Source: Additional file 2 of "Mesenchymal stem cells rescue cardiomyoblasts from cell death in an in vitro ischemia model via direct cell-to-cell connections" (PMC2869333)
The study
The authors deprive H9c2 rat cardiomyoblasts of oxygen and glucose for 150 min as an in vitro model of ischemia, then add healthy mouse bone marrow mesenchymal stem cells (MSCs). They study H9c2 viability and how the two cell types interact, using confocal microscopy and flow cytometry.

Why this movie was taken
It is part of the time-lapse series following the two cell types together on a coverslip after the deprivation. H9c2 cells are labelled with the membrane dye DiO (green) and MSCs with the membrane dye DiD (red); the fluorescence is overlaid on a grey transmitted-light image. Single panel. The printed clock runs from 0 to 150 min over 26 frames, so about 6 min per frame, although the methods give one picture every 3 min. The caption mentions 24 hours of co-culture; how clock zero relates to the addition of the MSCs is unclear. Scale bar 50 µm.

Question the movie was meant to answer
How do the green and red cells behave over time, in shape, position and any interaction with each other?

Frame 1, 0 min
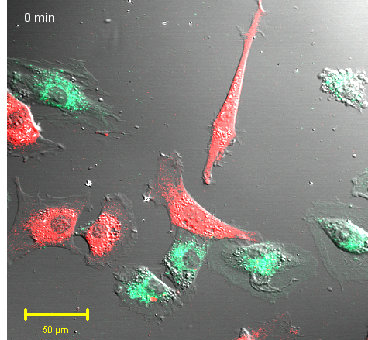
Two adherent cell types share this coverslip: H9c2 cardiomyoblasts that have been through 150 min without oxygen and glucose, and healthy bone marrow MSCs added as possible helpers. Loss of oxygen and glucose starves cells of ATP, so ion pumping, the cytoskeleton and adhesion suffer, and restoring supply can add oxidative injury. MSCs might help through secreted factors or by direct contact, including membrane bridges, vesicle exchange or fusion, and the movie can test only the contact side.

The H9c2 population is already uneven. Several cells remain spread, with thin lamellae and DiO in granules around an unlabelled nucleus, as expected once a membrane dye is internalised into endosomes. Others are retracted and coarsely granular, and one isolated cell has become a knobbly mass without a lamella, probably dying or dead.

The MSCs are well attached: one is stretched into a long spindle, others are broad with ruffled edges. One MSC lies against two H9c2 cells, so contact is established at clock zero. DiD is also already present on H9c2 cells: a compact spot beside one nucleus, a particle at the edge of another cell's lamella and a few fine specks among the DiO granules of a third. These, and the DiO specks between two neighbouring MSCs, may reflect membrane exchange, but engulfed or adhering debris would look the same, and carbocyanine dyes can pass to unlabelled cells and stain dead ones (PMC10353338). Fusion cannot be judged from one frame.

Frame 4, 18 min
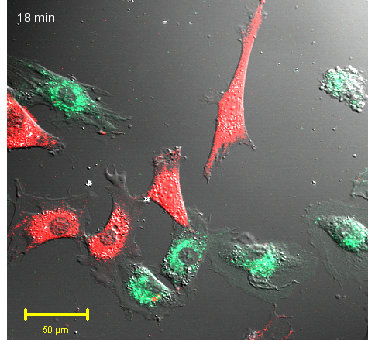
The MSCs are remodelling and moving within minutes, while most H9c2 cells hold their places. The MSC that lay against two H9c2 cells pulls its long tail in by about 50 µm, some 40 µm of it in the first 6 min, and ends up touching only one of them through a tapered tip. Such abrupt shortening suggests adhesions releasing under actomyosin tension. Its opposite lamella first fans out, then narrows and ruffles, so protrusion there is not sustained. No obvious DiD patch stays on the H9c2 cell it left, so contact alone need not mean stable attachment or bulk membrane transfer.

A neighbouring MSC sends out a forked lamella and reaches this cell through a thin process, so contacts form between MSCs too. The spindle MSC broadens and puts out a side process. H9c2 cells keep their lamellae, and one shifts roughly 10 µm beside an MSC; the knobbly cell shows no respreading. The DiD spot on one H9c2 cell persists, its origin still unknown.

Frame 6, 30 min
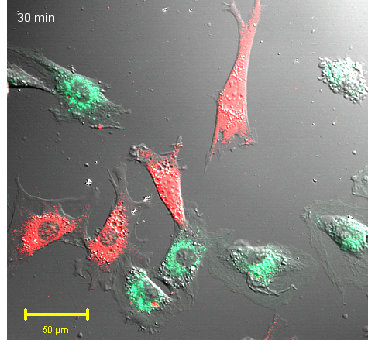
Contacts between the cells are proving short-lived, because the MSCs pull back as readily as they reach out. The MSC beside the upper H9c2 cell hardly moves until 24 min, then almost leaves the field by 30 min, withdrawing its tip by at least 40 µm. That resembles the earlier tail recoil and again suggests adhesions giving way under contractile tension, though detachment outside the view is possible. The upper H9c2 cell stays spread and crawls about another 10 µm in the same direction, so its nucleus has now travelled roughly 20 µm and this cell is clearly motile after deprivation. As it moves, a second, DiO-poor cell, probably H9c2, separates from its trailing side but stays attached by a tapered process.

The central MSC loses its thin link to the neighbouring MSC by 24 min, then splits its ruffling front into two lobes, one advancing about 20 µm. Its tapered rear still touches the same H9c2 cell, so this contact outlasts the MSC-MSC one; whether it is adhesion or a membrane bridge is unresolved. The neighbouring MSC's lower lamella now meets the lamella of the H9c2 cell that carries the compact DiD spot. The spindle MSC forks at one end while its opposite tail thins.

DiD spots on H9c2 cells persist without obvious spread, so there is no sign of bulk membrane mixing. The knobbly cell still has no lamella.

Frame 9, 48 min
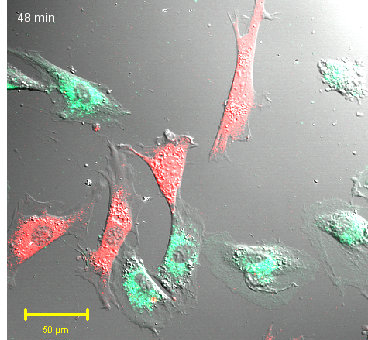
The contact between the central MSC and its H9c2 partner is lasting while both cells change shape around it. The MSC pulls its rear away by about 15 µm and narrows it to a thin neck, while one front lobe thins into a process and the other broadens and ruffles. The H9c2 cell elongates toward the neck and spreads a thin lamella past it along the MSC's flank, so it is protruding and not only being pulled. Their smooth, concave shared outline suggests tension across an adhesion. Membrane or cytoplasmic continuity remains unproven.

The neighbouring MSC becomes more spindle-shaped, extending a lamella that meets the central MSC's process and a tail beside the H9c2 cell with the compact DiD spot. That H9c2 cell draws its near end into a point that reaches the MSC's flank by 42-48 min, so a second H9c2-MSC contact is forming. MSC-MSC contacts also break and re-form.

As the upper H9c2 cell withdraws part of its lamella, a DiD spot is left outside its edge. I had counted that spot among those on H9c2 cells, but it is more likely adhering debris. The compact spot near another H9c2 nucleus persists; fine specks are hard to judge because brighter transmitted light washes them out from 42 min. The knobbly cell shows no recovery.

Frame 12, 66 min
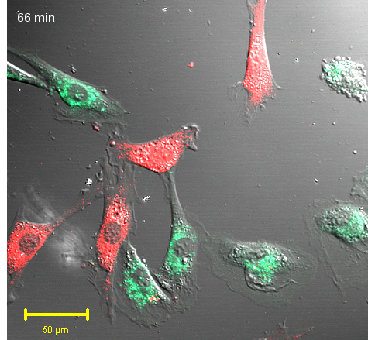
The central MSC gives up its rear, and the H9c2 cell is left joined to it by a process of its own. At 54 min, while the MSC's tail still reaches down to the H9c2 cell, a thin H9c2 strand already runs about 15 µm past the tail tip along the MSC's flank, and it climbs further by 60 min. The MSC then pulls the tail in, about 25 µm in all between 54 and 66 min, and turns crosswise, leaving an H9c2 process 35-40 µm long that reaches its underside. Protrusion of the H9c2 cell along the MSC therefore comes first; MSC contraction on a cell-cell adhesion probably stretches and narrows the result. The process carries a little DiO and no detectable DiD, with a DiO speck at its tip, so it looks like an H9c2 extension, not a shared bridge with mixed membrane.

The spindle MSC, touching no H9c2 cell in view, withdraws its tip by about 60 µm between 54 and 60 min, then fans out a small lamella. Retraction is therefore general MSC behaviour, not a response to H9c2 contact. The MSC-MSC contact broadens.

The old DiD spot near an H9c2 nucleus stays compact, and the knobbly cell shows more distinct bleb-like knobs, consistent with death.

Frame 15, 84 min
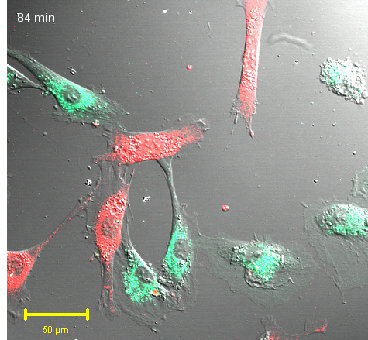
The H9c2 cell and the central MSC stay joined as their link is drawn out further. The MSC lengthens crosswise and shifts up, while the H9c2 process slims and stretches from about 35 to 45 µm with its end still splayed on the MSC's underside. This strengthens the case for a tension-bearing adhesion, although active H9c2 extension still cannot be excluded. The process carries only sparse DiO specks and no obvious DiD. The MSC's other end now appears to meet the upper H9c2 lamella.

The leftmost MSC backs away by about 20 µm, mostly between 72 and 78 min, and spins out a thin tether with granular DiD that still ends near the neighbouring MSC. Nanotubes in other cells can form by such separation, but a retraction fibre held by the substrate is equally likely. The MSC-MSC sheet thins into strands.

A DiD particle appears on bare coverslip between 78 and 84 min, so labelled debris probably drifts in the medium. That weakens contact transfer as the source of the persistent H9c2 spot. The knobbly cell does not recover.

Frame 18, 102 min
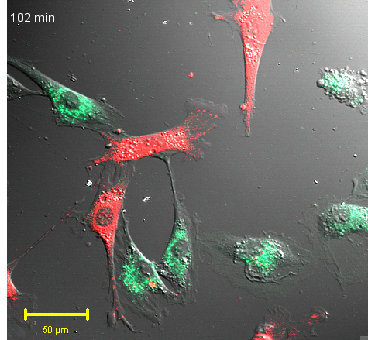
The MSCs keep redistributing themselves while their contact with H9c2 holds. The leftmost MSC hardly moves until 90 min, then retreats about 20-25 µm. Its thin, beaded tether does not simply lengthen: between 96 and 102 min its far end comes away from the front of the neighbouring MSC and shifts by about 30 µm, now meeting a fine strand from that cell's side. A wholly substrate-fixed retraction fibre should have stayed put, so partial peeling or a link between the two cells is likelier; an open nanotube remains unproven.

The central MSC fans its free end forward by roughly 15 µm, so it is protruding away from the H9c2 link. That H9c2 process thins and lengthens only slightly, to nearly 50 µm, and shows no obvious DiD. The upper MSC spreads its body while its tail thins with the tip still anchored, a polarised shape. The middle MSC's tail lengthens and forks.

The H9c2 cell with the compact DiD spot keeps its pointed end on the middle MSC's flank and draws its nucleus about 10 µm toward that contact. The spot travels with the nucleus, so it is internalised or firmly held by the cell, not lying on the coverslip. The bare-coverslip DiD particle, by contrast, is gone by 90 min, as expected of loose debris.

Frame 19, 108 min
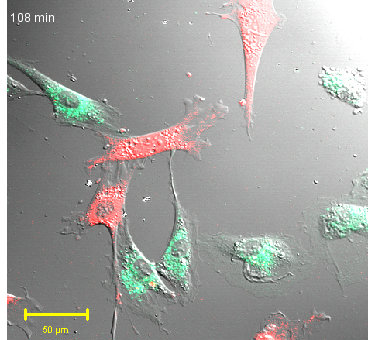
The MSCs break one link while keeping another. The leftmost MSC draws most of its labelled body out of view, and the beaded tether to its neighbour disappears within 6 min, so it probably snapped or was reeled in. Brighter transmitted light could hide faint DiD, but the strand's outline is gone too. Whatever it was, it was transient and left no obvious large DiD deposit on the neighbour. That cell ruffles a thin lamella outward where the strand had met it, and its forked tail is now a single long process running out of view.

The H9c2-central MSC contact survives: the process lengthens slightly, to about 55 µm, and straightens, and its splayed foot narrows and shifts about 5 µm along the MSC. A mobile adhesion under tension fits, with no obvious DiD entering. The central MSC's free end ruffles, and the lower MSC respreads. The compact DiD spot near an H9c2 nucleus persists; the knobbly cell stays unspread.

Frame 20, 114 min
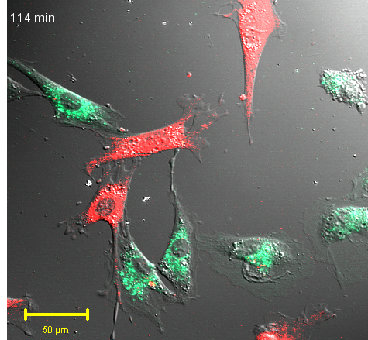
The MSC-H9c2 link persists through a quiet interval, but it looks less taut. The H9c2 process stays about 55 µm long and ends under the central MSC, yet its foot has moved about 3 µm along that cell's edge and its shaft, straighter at 108 min, is now slightly kinked and knobbly. Falling tension would explain this, as would cytoplasm or membrane moving along the process; no obvious DiD enters it.

The central MSC thins its ruffled free end into narrower strands and curls its opposite tip downward by about 5 µm, so its recent advance is not sustained. The upper H9c2 cell's DiO-bearing lamella tapers to this MSC's border, making that second contact more convincing, though overlap is possible.

The small DiD specks on the upper and central-right H9c2 cells stand out under the dimmer transmitted light, but similar specks were there in the first minutes, so they are not new transfer at this contact. The knobbly cell stays unspread.

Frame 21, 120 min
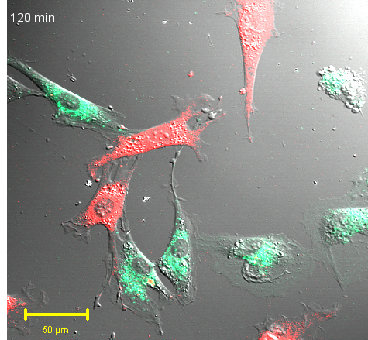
The neighbouring MSC abruptly gives up its long tail while its front stays attached to the central MSC. The tail, which ran out of view at 114 min, now ends inside the field as two or three short strands with knobbly tips, a withdrawal of at least 25 µm, while the body barely moves. Distal adhesions probably failed under actomyosin tension, leaving the branches held by the remaining ones; a small fragment on the old track may be a piece left behind. The strands lie close to an H9c2 cell, but its compact DiD spot looks unchanged, so this retraction brings no obvious transfer.

The H9c2-central MSC link persists. Its process is bowed and beaded, with fine side projections now clear near its base, so it is not simply a taut thread; local actin-driven protrusion is possible. No obvious DiD enters it. The central MSC gathers its free-end strands into thicker ruffles, and the knobbly cell still does not spread.

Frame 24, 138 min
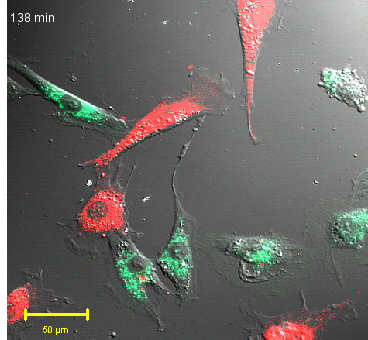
The central MSC advances away from its H9c2 partner, and their link stretches without breaking. The H9c2 process lengthens from about 60 to 90 µm, mostly between 126 and 132 min, as the MSC drops its lower forked strands and replaces ragged ruffles with a broad, DiD-poor lamella. Because the H9c2 body stays put while the process tip follows the MSC's edge, traction through an adhesion fits best. Active extension may supply membrane for so much new length. The process carries beads and a few DiO specks near its tip but no obvious DiD, so strong attachment still comes without visible membrane mixing.

The neighbouring MSC loses its remaining tail strands by 138 min. A DiD-bearing strand lies along the border of the H9c2 cell with the compact spot at 126-132 min, then is gone without leaving an obvious patch. The MSC's DiD-rich body compacts, but a thin, DiD-poor lamella spreads away from the central cell, so this is a change of polarity, not loss of spreading. Strands still join it to the central MSC, although one now ends freely, and the same H9c2 cell keeps its pointed end against the MSC's flank. The leftmost MSC pushes back into view, making its earlier exit a reversible excursion.

The compact DiD spot near an H9c2 nucleus persists. DiD also stands out on the central-right H9c2 cell, which carried fine DiD specks from the start, so this need not be recent uptake. The knobbly cell does not respread.

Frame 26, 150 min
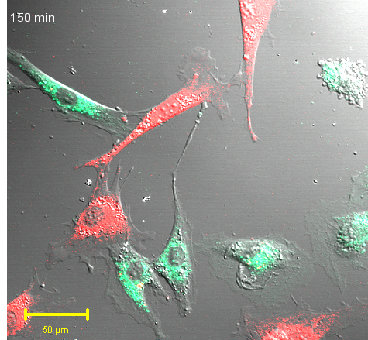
The central MSC keeps protruding, but its link to the H9c2 partner has almost stopped lengthening as the series ends. Its broad front splits into a ruffling, DiD-poor lobe and narrower processes, one now apparently touching the upper MSC's tail. The H9c2 process stays near 90 µm and draws into two straight segments meeting at a nearly stationary kink. That suggests a taut process pinned to the coverslip there, so the substrate probably carries part of the load. Its beads now sit along the stretch nearest the MSC, while the rest has thinned. As the MSC body narrows, the upper H9c2 lamella and a fine strand still meet it, strengthening the case for that contact.

The neighbouring MSC widens its DiD-poor lamella away from the central cell by 144 min, and its labelled body then spreads into a triangle on that side. It keeps strands to the central MSC, and the H9c2 cell with the compact DiD spot still tapers onto it. That H9c2 nucleus has moved about 20 µm toward this MSC over the series, with the spot beside it throughout.

DiD spots on H9c2 cells look fainter under brighter transmitted light, so loss cannot be inferred. The knobbly cell never respreads. Durable contact is supported for three H9c2 cells and mechanical coupling for one; fusion or bulk membrane mixing is not seen, and rescue cannot be judged.

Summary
Healthy MSCs crawl, recoil and respread among sparse H9c2 cells after oxygen-glucose deprivation, and one contact between the two cell types becomes a lasting mechanical link. At 0 min the central MSC lies against two H9c2 cells. By 18 min it has pulled in its tail by about 50 µm and kept only one contact. Its rear narrows to a neck by 48 min while the H9c2 cell protrudes along its flank. Between 54 and 66 min the MSC rear retracts and turns, leaving an H9c2 process that bears a little DiO and no detectable DiD. That process grows from 35-40 µm at 66 min to about 60 µm at 120 min, jumps to about 90 µm by 138 min as the MSC protrudes away, and then stays near that length. H9c2 protrusion probably starts the link, and MSC contraction and lamellar traction through a cell-cell adhesion probably stretch it. Some H9c2 cells also move: the upper one shifts about 20 µm by 30 min and later drifts partly back, and the one with the compact DiD spot moves about 20 µm toward the neighbouring MSC. MSC-MSC contacts form, thin and break, including a beaded tether lost by 108 min. One knobbly H9c2 cell never respreads and is probably dead.

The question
The movie answers this partly. Shape and position are clear: MSCs repeatedly change both, while H9c2 cells range from nearly fixed to slowly motile. Durable contact is clear for one H9c2-MSC pair (48, 66, 102, 138 and 150 min). Two more are likely: the H9c2 cell with the compact DiD spot tapers onto the neighbouring MSC from about 48 min, and the upper H9c2 cell meets the central MSC from about 84-90 min. Neither fusion nor bulk membrane mixing is visible. In a companion movie from the same study a fusing pair spreads DiD around the H9c2 nucleus within about an hour and ends as one two-nucleus body with both dyes; nothing like that happens here. Compact and fine DiD spots are on H9c2 cells from the first minutes, so their origin is unknown. The compact spot travels with its nucleus, so it is held by the cell, while other DiD particles are loose debris. The movie cannot show whether the link is an open nanotube, whether cargo passes, or whether MSCs rescue H9c2 cells.

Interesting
1. The H9c2 process first runs along the MSC's flank (48-60 min), later lengthens as the MSC advances, and ends near 90 µm with a kink between two straight segments (138-150 min). It may be under tension and pinned to the substrate at the kink. I am fairly confident of mechanical coupling, less so of pinning. Laser-cut the process and watch for recoil, and image N-cadherin, vinculin, F-actin and microtubules.

2. The three H9c2 cells with lasting MSC contact become more elongated between 0 and 150 min, and one moves toward its MSC, while the central-right cell, without lasting contact, changes little. MSC contact or nearby signals could promote remodelling, but MSCs might simply meet more motile cells. An H9c2 cell at the edge of the field shifts and compacts with no MSC touching it in view, so contact is not needed for shape change. Confidence is low with so few cells. Compare many contacted and uncontacted cells, MSC-conditioned medium, and H9c2-only cultures.

3. The beaded MSC-MSC tether shifts its far end by about 30 µm at 102 min and disappears by 108 min. It could be a peeling retraction fibre or a transient nanotube; nanotubes are reported to form both by protrusion and by cells moving apart (PMC13237313). I cannot decide. Z-stacks would show whether it hangs free, and photoactivated cytosolic and mitochondrial markers would test continuity and transport.

